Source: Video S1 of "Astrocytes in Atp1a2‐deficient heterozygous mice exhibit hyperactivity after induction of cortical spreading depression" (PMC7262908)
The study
The authors use two-photon calcium imaging in the cortex of living, isoflurane-anaesthetised mice to compare neurons and astrocytes in wild-type mice and in Atp1a2-deficient heterozygotes, a model of familial hemiplegic migraine type 2, during cortical spreading depression (CSD), which is closely linked to migraine aura.

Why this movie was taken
It is the representative wild-type recording. The adult female mouse carries the G-CaMP7 transgene. Green is G-CaMP7, a calcium indicator in cortical neurons and astrocytes (brighter when calcium rises); red is sulforhodamine 101, which labels astrocytes. The two channels are merged in one panel. To induce CSD, 2 µL of 1 M KCl was put in a small skull hole 4.5 mm anterior to the centre of the imaging window, outside the field; imaging began immediately afterwards. Depth 200 µm, field 508 × 508 µm (about 2 µm per pixel here), acquired at one frame per 3 s for 30 min. The printed clock runs from 0 to 1800 s; some frames may be repeats. Playback is 12 times real speed.

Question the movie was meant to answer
Does calcium signal in cortical neurons and astrocytes change after KCl application, and if so when, where and in which cells?

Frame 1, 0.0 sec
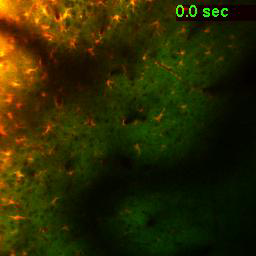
The system is the upper cortex of a living, anaesthetised wild-type mouse, where neurons, astrocytes and blood vessels share a tightly regulated extracellular fluid. Neurons release potassium and glutamate when they fire. Astrocytes clear both, helped by the α2 Na⁺/K⁺-ATPase encoded by Atp1a2, which is intact here. From other work, concentrated KCl can overwhelm this clearance: neurons depolarise en masse, calcium enters through voltage-gated and NMDA channels, and the potassium and glutamate they release recruit neighbouring tissue. The resulting depolarisation usually creeps along at a few millimetres per minute, so from 4.5 mm away it would be expected after a minute or more.

For now the tissue appears to be at rest. G-CaMP7 gives a dim, fine-grained haze, probably mostly neuropil (axons, dendrites and fine astrocyte processes), with small dark spots that may be neuronal cell bodies or nuclei. No calcium front crosses it. SR101 picks out scattered star-shaped astrocytes, and some labelled processes line a thin, straight structure that is probably a capillary wrapped by endfeet. The broad dark bands are probably shadows of overlying surface vessels. SR101 is much stronger along one edge, likely from uneven dye loading, so brightness there cannot be read as high calcium; only changes over time can.

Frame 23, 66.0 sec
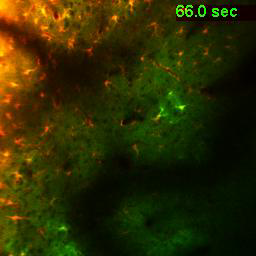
Small groups of astrocytes have begun to raise their calcium, while most of the tissue stays at rest. For about the first 48 s G-CaMP7 barely changes. By 54 s one cell with branching processes, lying beyond the large vessel shadow, lights up; within 6 s its outline fades while a fainter glow spreads over about twice the area around it. By 60 s a separate cluster and a patch at the field's edge are bright, and by 66 s both cover more tissue. In the cluster, G-CaMP7 rises in cells that SR101 had already marked as astrocytes, and in the fine processes between them, so this is probably astrocytic, though some neuropil may contribute.

The sites are scattered, each spreads only some tens of micrometres, and no continuous front joins them. That argues against the mass neuronal depolarisation having reached the field, since such a front would cross hundreds of micrometres in this time. More likely, astrocytes are releasing calcium from internal stores and passing it to neighbours by ATP or gap junctions. Early potassium or glutamate changes from the approaching disturbance could trigger this, but spontaneous astrocyte activity is not excluded.

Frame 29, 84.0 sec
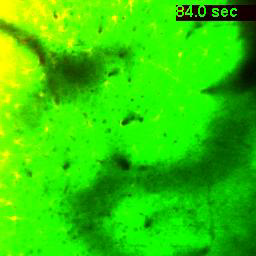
The spreading depolarisation has now swept the field. A sharp G-CaMP7 front enters at 72 s, is midway across by 78 s, and by 84 s nearly all the tissue is bright. It advances about 40 µm/s (roughly 2.4 mm/min), somewhat below the mean of 3.9 mm/min reported for repeated KCl-evoked waves in anaesthetised mice [PMC7393358]; its tilt may partly reflect line-by-line scanning. So steep and continuous a rise suggests that potassium and glutamate released by depolarised neurons recruit the next tissue, flooding neuropil with calcium through voltage-gated and NMDA channels. Astrocytes probably join in, but the saturated signal hides each cell type's share; what stays dark is largely vessels, their shadows and perhaps nuclei.

The early astrocyte cluster stays bright ahead of the front and its signal keeps spreading slowly, by tens of micrometres, but it starts no wave of its own; the front reaches it from elsewhere. The edge patch was likewise lit before the front came in. Both could be responses to early ionic changes. Patchy dimming behind the front may be early recovery or a vascular change.

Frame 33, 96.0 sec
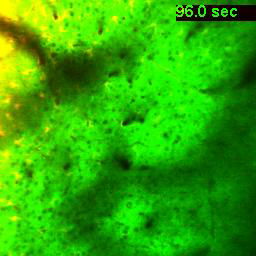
The neurons are still flooded with calcium, but the load has begun to fall about 20 s after the front entered. G-CaMP7 drops below saturation unevenly, so that by 90 s much of the tissue is mottled while neuropil between the large vessel shadows stays near maximum; by 96 s that region is mottled too. Dark spots about 7-10 µm wide emerge, probably neuronal nuclei that exclude the indicator. Probably calcium entry is slowing as pumps and exchangers extrude it and Na⁺/K⁺-ATPases rebuild ion gradients, but the fall is too small to show repolarisation.

Some of the dimming may be vascular. The vessel beside the SR101-rich tissue and the dark patches near it look broader and darker, and other shadows lose their crisp edges. Dilation or added blood absorbing light is possible, as are tissue swelling and a focus shift. SR101 shows where astrocytes lie, but cannot yet separate their calcium from the neuropil's.

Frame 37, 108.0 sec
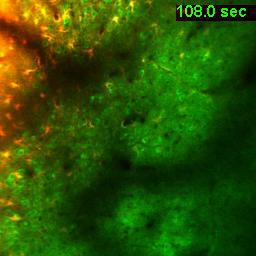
The neurons are now clearing their calcium load, with the neuropil apparently ahead of the cell bodies. G-CaMP7 falls steeply across the whole field by 102 s and further by 108 s, about 25-35 s after the front passed. Half-clearance is nearly simultaneous everywhere, so the tissue invaded first has held its load about 30 s and the far tissue about 25 s. Where dark spots stood in bright neuropil, some cells now appear as rings about 12 µm across, brighter than their surroundings. This supports reading the spots as indicator-free nuclei within neuronal cytoplasm. Thin axons, dendrites and spines probably empty faster because they have more membrane, and so more pumps and exchangers, per unit volume.

The neuropil between the large vessel shadows stays brightest. SR101 dims by only about 15% as G-CaMP7 falls by more than half, so blood absorption, swelling or defocus can explain only a small part; acid quenching may add to it. Some astrocytes, and processes along the probable capillary, keep G-CaMP7 signal while others show little, suggesting uneven astrocytic calcium.

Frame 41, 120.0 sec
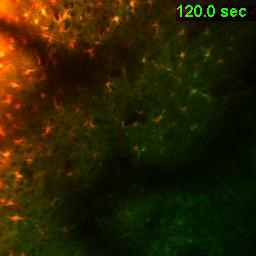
The neurons have now cleared most of their calcium load, about 45 s after the front passed, and their cell bodies empty after the neuropil, as I proposed. In the tissue between the large vessel shadows, which recovers last, neuropil G-CaMP7 drops by 114 s and exposes many round or ring-shaped cell bodies. By 120 s nearly all have faded too. So steep and widespread a fall suggests neurons have largely repolarised, closing voltage-gated and NMDA channels so that extrusion outpaces entry. Calcium imaging cannot show the membrane potential or whether ion gradients are fully restored.

Most SR101-marked astrocytes also lose G-CaMP7, so their calcium has probably fallen too. A few keep it, including a cell with a long process near a vessel shadow, probably an astrocyte. A couple of isolated round cells that also stay bright are more likely slow-clearing neurons. SR101 still outlines the same astrocytes and probable capillary sharply, so the focal plane has held and defocus cannot explain the fall.

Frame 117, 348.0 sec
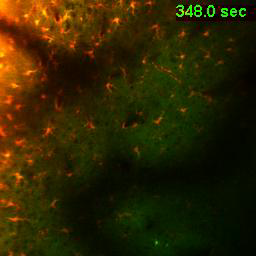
The neurons have dropped below their resting calcium signal, and no second depolarisation front is seen. By 156 s the last bright cells have faded; the cell with the long process and its bright neighbour remain as SR101-marked shapes, so both were astrocytes with prolonged signals. G-CaMP7 in the neuropil bottoms out near 130 s at about 30% below its level before the wave, while SR101 in the same tissue is back near its starting level. Lasting blood absorption or defocus therefore explains little of the deficit. More likely neurons are silenced, as after spreading depolarisation in other work [PMC8047013], and G-CaMP7 may also be dimmed by acid. The signal then climbs for minutes but is still below its starting level at 348 s.

Astrocytes are the active cells in this quiet. One at the field's edge flares by 174 s, others in the SR101-rich tissue near 204-228 s and again at 288 and 324 s, and one near the probable capillary at 216 s. They light singly, mostly for seconds to tens of seconds, which suggests local store release. A cell beyond the large vessel shadow lasts far longer: bright from 222 s with short processes, shrinking to small spots by 348 s. SR101 is too weak there to confirm that it is an astrocyte.

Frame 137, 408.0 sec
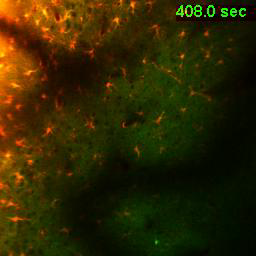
The neurons and most astrocytes stay at low calcium, and no second depolarisation crosses the field more than five minutes after the first. Neuropil G-CaMP7 is still climbing slowly, by about 5% over this minute, and has regained the level before the first wave in some tissue but remains about a tenth below it in much of the field. Recovery, whether of firing, pH or both, is therefore not finished. Steady signal at one frame per 3 s cannot show whether normal firing has returned.

The cell beyond the large vessel shadow does not relight its processes. One spot a few micrometres wide persists, while its fainter neighbour flickers and is barely visible by 408 s. This could be lingering calcium in a small part of that cell, but such a fixed point could also be autofluorescent material.

Several SR101-marked astrocytes and their processes sharpen while others fade, without matching G-CaMP7 changes. The tissue has probably shifted slightly in depth, perhaps as swelling or vessel calibre changes, so these are not calcium events.

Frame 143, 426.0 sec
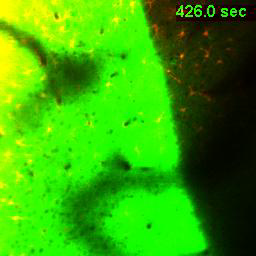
A second spreading depolarisation is crossing the cortex, about 340 s after the first, so neurons had restored enough of their ion gradients to be recruited again. KCl remaining at the skull hole probably re-ignited it, although the origin is out of view. G-CaMP7 jumps to saturation behind a sharp front that enters from the SR101-rich side at 414 s and covers most of the field by 426 s. It advances at about 28 µm/s (1.7 mm/min), slower than the first wave, which fits the relative refractoriness seen in other work.

Ahead of the front, neuropil and SR101-marked astrocytes stay near rest, with no bright astrocyte cluster like the one before the first wave. Early astrocyte calcium is therefore probably not required for the wave to spread. Behind it, astrocytes and neurons cannot be separated. Tissue under the vessel shadows also brightens, supporting the view that these are shadows over active cortex.

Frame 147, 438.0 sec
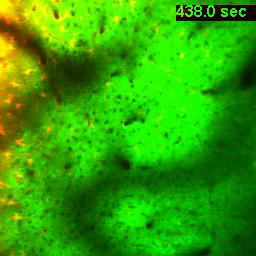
The second depolarisation has finished recruiting the field, and the tissue it reached first is already shedding calcium. The front continues at roughly 25 µm/s, engulfing the last resting neuropil and SR101-marked astrocytes near the far side by 432 s and leaving the field by 438 s. Near the SR101-rich side, G-CaMP7 falls enough for SR101 to dominate again, about 24 s after the wave entered, and neuronal nuclei reappear as dark spots across much of the tissue. This is sooner than before: the first-reached tissue has lost a fifth of its peak some 18-20 s after the front, against 23-25 s in the first wave. Calcium extrusion is therefore not weakened. The depolarisation may be shorter in tissue that has not fully recovered, or extrusion may be faster.

Tissue beyond the large vessel shadow becomes mottled within seconds of the front's passage, while the neuropil between the shadows stays saturated, as before. This repeated pattern points to local differences, perhaps in overlying blood or signal strength, as well as calcium clearance. Vessel shadows also broaden again, consistent with dilation or swelling, so some dimming is probably optical. Astrocytic calcium remains inseparable from neuropil.

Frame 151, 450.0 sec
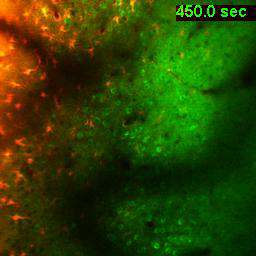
Calcium clearance now travels across the cortex as a trailing wave, in roughly the order in which the neurons were recruited. At 444 s the neuropil near the SR101-rich side has dimmed, leaving ring-shaped neuronal cell bodies. By 450 s most of these have faded, while rings have appeared further along, at the near edge of the bright tissue between the shadows and beyond the large vessel shadow. Neuropil on the far side is dimming but still shows mostly dark nuclei. This band of rings shifts at very roughly 30 µm/s, close to the front's speed, so each patch probably repolarises and extrudes calcium after a similar delay of about 24 s, with local differences superimposed. The first wave was different: its far tissue cleared almost together with its near tissue.

The somata again empty after the neuropil. Near the SR101-rich side they fade about 30-35 s after the front, compared with 40 s or more in the first wave. Vascular absorption may deepen the dimming but cannot easily produce this sequence. Most SR101-marked astrocytes on the recovered side have also lost G-CaMP7, though a few near the field's edge may retain some.

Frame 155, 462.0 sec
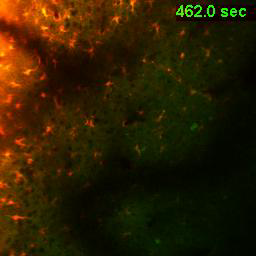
The trailing clearance wave has reached the far side, and neurons across the whole field have now shed most of their second calcium load. In the tissue between the large vessel shadows, neuropil G-CaMP7 collapses by 456 s and leaves ring-shaped cell bodies. By 462 s nearly all of these have faded too. The far tissue reached half-clearance about 24 s after the front, much as in the first wave, and the near tissue about 6 s sooner than then, so calcium extrusion, and the ATP supporting it, are not obviously failing after two depolarisations.

One round cell without clear SR101 stays bright at 462 s. A cell at the same place also outlasted its neighbours at 120 s, so it is probably one neuron that clears calcium slowly each time. A smaller spot beyond the large vessel shadow is the one already lit before this wave, so it is not simply slow clearance. Most SR101-marked astrocytes re-emerge with little G-CaMP7, and I see no clear counterpart to the bright, long-process astrocyte that outlasted the first wave.

Neuropil G-CaMP7 is again below its level before the wave. SR101 is also about 15% down in the same tissue, so swelling, added blood or a focus shift probably exaggerates the calcium fall for now.

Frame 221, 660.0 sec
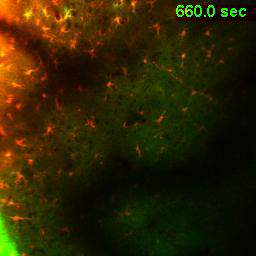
A third spreading depolarisation is entering the cortex, about 245 s after the second arrived. At 660 s G-CaMP7 is saturated in one corner on the SR101-rich side, behind a sharp edge, while neuropil beyond it stays near rest. Neurons have evidently rebuilt enough ion gradient to be recruited again, and residual KCl probably still drives the out-of-view origin. One frame gives no speed.

In between, the slow round cell faded and neuropil G-CaMP7 recovered only partly. It stood about 15% below its level just before the second wave and further below its starting level, so this wave meets less recovered tissue.

Astrocytes were livelier. SR101-marked cells raised G-CaMP7 at different times: one at the field's edge from 504 to about 550 s, then one beside a vessel in the SR101-rich tissue from 546 s, still bright at 660 s. A neighbour joined it only near 564-594 s, another edge cell flared near 564-576 s, and a different neighbour lit from 636 s. Their asynchrony suggests local store release rather than a common response to the approaching front. The spot beyond the large vessel shadow faded, rebrightened near 504-528 s and was gone by about 600 s, so its signal really changed.

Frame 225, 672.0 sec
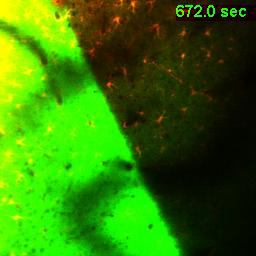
The third spreading depolarisation is halfway across the field, recruiting resting cortex along a sharp, continuous front. G-CaMP7 jumps to saturation in the newly reached tissue, and the front covers about 145 µm in each 6 s step. That is roughly 24 µm/s (1.4 mm/min), slower than the first wave at about 40 and the second at about 28 µm/s. In models and other experiments, waves slow in incompletely recovered tissue and can be blocked there [PMC3882242], so partly restored ion gradients are a likely cause here.

Two bright SR101-marked astrocytes stay lit at 666 s, well ahead of the front, without starting a wave of their own; the front reaches them by 672 s from elsewhere. This again suggests that local astrocyte calcium does not drive the spread. Other astrocytes ahead, and the neuropil around them, show no measurable change until the front arrives.

Behind the front, small dark spots, probably neuronal nuclei, already emerge in the tissue reached first, 6-12 s after recruitment. Neuropil there is probably just dropping below saturation, although a lower peak is possible.

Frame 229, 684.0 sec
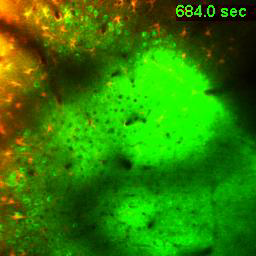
The third depolarisation is losing its drive as it crosses, so it is recruiting this cortex unevenly. Through the tissue between the vessel shadows, the G-CaMP7 front bulges forward but slows from about 20 µm/s by 678 s to roughly 12-16 µm/s by 684 s. Along its flank, where it lagged, it has nearly stopped: SR101-marked astrocytes and neuropil just ahead stay near rest, and some ring-shaped neurons are bright just outside the saturated tissue. They were either recruited without their surroundings or had neuropil that filled and cleared within 6 s. Beyond the large vessel shadow the wave reaches the far side with a diffuse, weaker rise.

Calcium clearance has meanwhile begun sooner. On the lagging flank, neuropil saturated at 678 s is already dim by 684 s, exposing rings within about 6-12 s of recruitment, where earlier waves took nearer 25-30 s. Even the tissue reached first is halfway cleared after about 19-20 s. This favours a briefer or weaker depolarisation. Incompletely recovered ion gradients probably leave too little potassium and glutamate release to ignite the next neurons; in other mice, waves less than 300 s after the last had altered amplitude [PMC7393358]. Spread at another depth is possible, and vascular absorption may exaggerate the dimming.

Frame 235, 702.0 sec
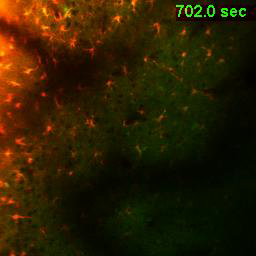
The third depolarisation has died out within the field: its recovering back caught up with its stalled front. In the tissue between the vessel shadows, G-CaMP7 is not seen to saturate beyond the edge reached at 684 s, and astrocytes and neuropil on the lagging flank stay near rest. By 690 s even the last tissue recruited has dimmed, leaving crowded rings of neuronal cytoplasm, and by 696 s nearly all are gone, except a round neuron that had also cleared last after the first two waves. Tissue recruited late was half cleared within about 12 s, against 19-20 s where this wave entered. This supports a depolarisation that shortened as it spread, probably with too little potassium and glutamate release to ignite the next neurons.

Beyond the large vessel shadow, the weaker rise lasts longer. Faint rings remain toward the far side at 696 s and fade by 702 s, so that arm may have left the field.

The uninvaded flank now acts as a control within the same cortex. Its neuropil G-CaMP7 does not fall below its earlier level, and SR101 there is steady, whereas most invaded tissue is again darker than before the wave. The darkening after a wave therefore follows local depolarisation rather than a change shared by the whole field, although it does not separate silenced neurons from acid or local blood.

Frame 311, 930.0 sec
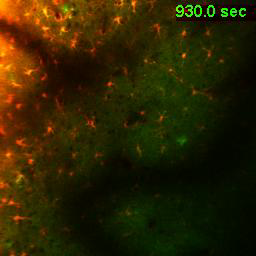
The neurons remain at low calcium and show no fourth depolarisation about 270 s after the third entered, longer than the gap between the second and third. The KCl source may be diluting or its surroundings refractory. Neuropil G-CaMP7 climbs steadily in the tissue the third wave invaded, by some 15-25% since 702 s, without levelling off. SR101 stays flat, so this is more likely slow recovery of calcium signalling or pH than of blood volume. It is still well below its starting level near the SR101-rich side.

Astrocytes again become active one at a time. One SR101-marked cell at the field's edge flares at 786-798 s. Another, near the lower field edge, lights up with its processes from 792 s and is still bright at 930 s, suggesting sustained or repeated release from internal stores. The branching astrocyte in the SR101-rich tissue has dimmed by about 790 s, but a compact cell just beside it, without clear SR101, stays bright. It could be a neuron with lasting high calcium.

An irregular cell about 20 µm across, beside the large vessel shadow, brightens from about 912 s and peaks near 918 s. It is probably an astrocyte, but it lacks clear SR101, so a neuron remains possible.

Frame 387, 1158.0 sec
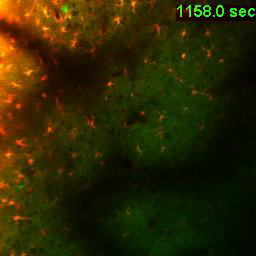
The neurons still show no fourth depolarisation about 500 s after the third entered, so the KCl drive has probably fallen below what ignites a wave. Neuropil G-CaMP7 keeps recovering, up by about another 10-20% since 930 s in the invaded tissue and now nearing its starting level in much of the field, while SR101 drifts slightly down. Slow return of calcium signalling or pH remains the simplest explanation.

Other calcium signals are confined to single cells. The irregular cell beside the large vessel shadow dims from its peak but holds a signal to about 1098 s and is gone by 1150 s, a transient of some three minutes that still fits either cell type. In the SR101-rich tissue one SR101-marked astrocyte flares at 990-1014 s, and another at the field's edge at 1044 s, declining over the next minute without igniting its neighbours, consistent with local store release. The active astrocyte near the lower field edge loses its G-CaMP7 by about 1000 s, while a small spot just beside it, without SR101, grows brighter from about 960 s; the two are probably separate cells.

The compact cell in the SR101-rich tissue is brighter still and lacks clear SR101, so a neuron with sustained high calcium is more likely than an astrocyte.

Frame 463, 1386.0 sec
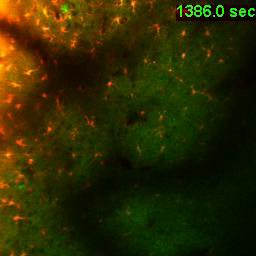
The cortex stays in a quiet, low-calcium state, with no fourth depolarisation seen about 725 s after the third entered. Neuropil G-CaMP7 shows none of the steep drops that followed each wave. It is still recovering: apart from a shallow dip near 1230 s, when SR101 dims with it and a small depth shift is likely, it rises by about 10% near the SR101-rich side and beyond the large vessel shadow and is roughly level elsewhere. Slow recovery of firing or pH is therefore nearly but not fully complete. The KCl drive has probably diluted below threshold, though a lasting rise in that threshold is also possible.

Astrocytes are quieter than before. An SR101-marked spot beside a dark vessel-like opening flashes at 1176 s and is back to rest by the next frames, too brief for the long store releases seen earlier; otherwise I see no clear astrocyte flare.

The compact cell in the SR101-rich tissue stays bright throughout, and the small spot near the lower field edge also persists and brightens somewhat. Calcium held high this long suggests stressed or indicator-overloaded neurons rather than signalling astrocytes, but their identity remains open. The spot's slow growth argues against purely fixed autofluorescence, though focus drift could do the same.

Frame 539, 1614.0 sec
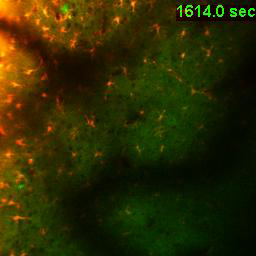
The cortex holds its quiet state, with no fourth depolarisation seen about 950 s after the third entered, and the neuropil has now recovered its resting signal. G-CaMP7 rises a little further to about 1430 s and then stays flat at about the level it had before KCl, somewhat above it beyond the large vessel shadow. The deficit left by the waves has therefore taken about 12 minutes to disappear after the last one. Vessel shadows keep their calibre. Whether normal firing has returned remains unknown.

SR101-marked astrocytes show no sustained new calcium rise. One small spot near the probable capillary lights for a single frame at 1506 s, too brief to identify. Slight sharpening or fading of some cells has no G-CaMP7 counterpart and fits small depth drift.

Two cells in the SR101-rich tissue stay bright: the compact one and the small spot near the lower field edge, which is brighter than before. The spot now looks like an arc beside a dark centre, as if cytoplasm partly enclosed an indicator-free nucleus. This makes a neuron with lasting high calcium or heavy indicator load plausible there, but its identity stays uncertain.

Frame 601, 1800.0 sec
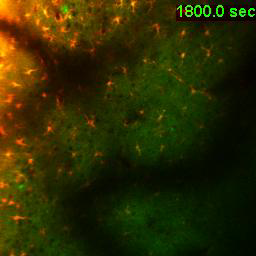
The cortex ends the recording still quiet, with no fourth depolarisation seen about 1,140 s after the third entered. Neuropil G-CaMP7 stays at about its level before KCl and vessel shadows keep their calibre. Neurons evidently keep calcium extrusion ahead of entry; that fits a potassium drive now below threshold, but does not prove normal firing.

Astrocyte signals are small and brief: one SR101-marked cell near the SR101-rich edge lights for a single frame at 1650 s, and a small spot between the vessel shadows without clear SR101 flickers at about 1758-1788 s. The compact cell and the small spot in the SR101-rich tissue stay bright to the end with only slight variation. Such steadiness fits indicator-overloaded or stressed neurons better than signalling astrocytes, without proving it.

Over the half hour, KCl was followed by three waves, each slower and with a shorter calcium load than the last where it entered, the third dying out within part of the field. Astrocyte flares between them stayed local, so neuronal recruitment probably carried the spread, although astrocytes' share within each front remains unresolved.

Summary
In this cortex, neurons and astrocytes share an extracellular fluid whose potassium and glutamate must be cleared. From other work, concentrated KCl overwhelms clearance, so neurons depolarise together and recruit their neighbours. Here the tissue rested until scattered astrocytes raised calcium at 54-66 s, each site spreading only locally. A G-CaMP7 front entered at 72 s, crossed at about 40 µm/s and filled the field by 84 s. Neuropil then cleared before neuronal cell bodies, mostly by 120 s, and its signal fell about 30% below its starting level.

A second wave crossed more slowly (about 28 µm/s) at 414-438 s, with clearance trailing it until 462 s. A third entered at 660 s, slowed from about 24 to 12-16 µm/s, and died out between the vessel shadows by 702 s, probably because ion gradients had not fully recovered. Astrocytes flared singly between waves. Neuropil signal dropped after each wave and regained its starting level only by about 1430 s, with a few individual cells staying bright to 1800 s.

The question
Yes: calcium rises in three waves after KCl, entering at 72, 414 and 660 s. The movie answers when and where clearly: the first two cross the whole field from the SR101-rich side (72-84, 414-438 s), and the third only part of it (660-702 s). Which cells is answered partly. Dark nuclei, then ring-shaped somata at 102-114, 444-456 and 684-690 s, show neuronal involvement. SR101-marked astrocytes rise separately before the first wave (54-66 s), outlast it (120 s), and flare between and after waves (174-324, 504-660 and 786-1060 s). Within each saturated front they cannot be separated from neuropil; in one G-CaMP7 mouse line, diffuse signal is known to mix neuronal and astrocytic processes [PMC4804173]. This one animal, without a control application, cannot by itself prove KCl caused the waves.

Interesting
1. Calcium elevation shortened from wave to wave. Half-clearance took about 30, 24 and 19 s where the waves entered and about 25, 24 and 12 s farther on, and the third wave stalled. Refractory tissue may release too little potassium to recruit its neighbours. The shortening and stall are clear at this depth, their cause uncertain. Test: record potassium and DC potential while varying the interval between stimuli, and image several depths.

2. Neuropil G-CaMP7 fell below rest after each wave and took minutes to return, while SR101 recovered within about a minute. The flank the third wave failed to invade was spared, so the deficit follows local depolarisation. Silenced neurons or acid could cause it. The pattern is convincing, the cause open. Test: record firing together with a pH sensor and a calcium-insensitive fluorescent protein.

3. Neuropil dimmed before somata in every wave, and one round neuron cleared last all three times. Thin processes may extrude calcium faster through their greater membrane per volume, and cells may differ in pumps or buffering. The order is convincing, but acid quenching and blood absorption may contribute. Test: soma- and axon-targeted neuronal indicators, plus inhibition of calcium pumps.

